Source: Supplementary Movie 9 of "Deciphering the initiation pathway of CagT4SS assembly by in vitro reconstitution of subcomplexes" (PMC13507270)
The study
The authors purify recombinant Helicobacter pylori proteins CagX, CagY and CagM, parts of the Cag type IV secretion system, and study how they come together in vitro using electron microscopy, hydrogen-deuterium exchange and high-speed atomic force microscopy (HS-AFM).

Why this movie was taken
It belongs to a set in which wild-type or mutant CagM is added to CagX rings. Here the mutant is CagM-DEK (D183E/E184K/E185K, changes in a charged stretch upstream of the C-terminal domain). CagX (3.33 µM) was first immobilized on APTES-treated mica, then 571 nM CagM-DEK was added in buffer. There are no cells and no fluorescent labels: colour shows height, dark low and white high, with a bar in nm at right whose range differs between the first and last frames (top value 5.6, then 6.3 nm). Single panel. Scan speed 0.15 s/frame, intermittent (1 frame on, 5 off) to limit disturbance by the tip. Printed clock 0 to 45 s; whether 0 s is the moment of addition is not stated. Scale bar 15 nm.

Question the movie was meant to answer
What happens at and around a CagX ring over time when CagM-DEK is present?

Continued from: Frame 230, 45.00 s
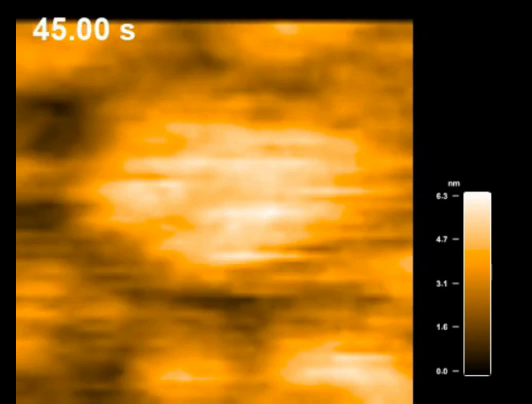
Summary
CagX and CagM are parts of the Cag type IV secretion system, the machine *H. pylori* uses to deliver CagA into gastric cells. Here a CagX ring sits on mica, without membrane or other Cag partners, and meets CagM-DEK, whose altered charges may weaken protein contacts. The ring begins as an uneven mass (0 s) and resolves a cavity that lasts many scans (from 4.50 s). It then flexes, tilts or exchanges loose protein. Rim segments sink and return: one flank opens the ring into a C (11.70–12.60 s), the upper arc falls and recovers over two scans (12.60–14.40 s), and the lower rim drops, rebounds by more than 1 nm and settles (32.40–34.20 s). The cavity closes and reopens (20.70–21.60, 28.80–32.40, 36.90–40.50 s). Projections at the rim are mostly brief, although some sites are used repeatedly. Protein patches nearby gather, flatten and re-form without lasting attachment. Finally the cavity fades over 42.30–43.20 s and is filled at 44.10 and 45.00 s.

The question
The movie answers this for one ring. In the presence of CagM-DEK, the CagX ring stays in place and remains changeable, with short-lived protein contacts and no lasting layer built around it. The area it covers above its surroundings fluctuates without a steady rise, and the last scans stay within the range seen earlier, so growth is not shown. The companion movies sharpen the reading. With wild-type CagM the assembly is about 41 by 44 nm around a hole that stays open, and it is already that large at its own 0 s; measured the same way, the DEK assembly is typically about 35 by 22 nm. That supports a defect in building or keeping the outer belt, with the caution of one ring per movie. CagX alone, a ring about 19 nm across, also loses and shifts segments within seconds under continuous scanning, so rim flexing here need not involve CagM-DEK. Without labels, bound mutant cannot be told from CagX. The height range changes between scans, so some apparent collapses and recoveries were display effects.

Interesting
First, the rim recovers from local sinking, in one or two scans. CagX may form a flexible ring that needs partners to hold it rigid; in cells, CagX and CagY together are enough to keep the periplasmic ring structured [PMC11024343]. I am fairly confident of the reversibility, less so of its cause, since the tip could push subunits. Scanning at several forces, and crosslinked rings, would test this.

Second, certain sites stand out. The lower arc carries the tallest protein in 16 of the 23 scans up to 19.80 s, but in only 7 of the 28 after that, while protein repeatedly meets the upper arc (22.50, 26.10, 34.20–36.00 and 40.50 s). These could be weak CagM-binding sites, or thick or loose CagX segments. Confidence is low, because other flanks also make contacts and streaks show that the tip disturbs the rim. Tagged CagM-DEK, concentration series and dwell times across many rings would separate these.

Third, the cavity closes without a lasting gain in area. Its longest closure once resolved, four scans from 28.80 to 31.50 s, reversed within 0.9 s; the final filled state has lasted only two scans. Subunits may lean inward, or CagM-DEK or stray CagX may cover the opening. Confidence is good that closure is reversible in general, and low about whether the last one is. Longer recordings, washing out CagM-DEK and class averages of many rings by electron microscopy would help.

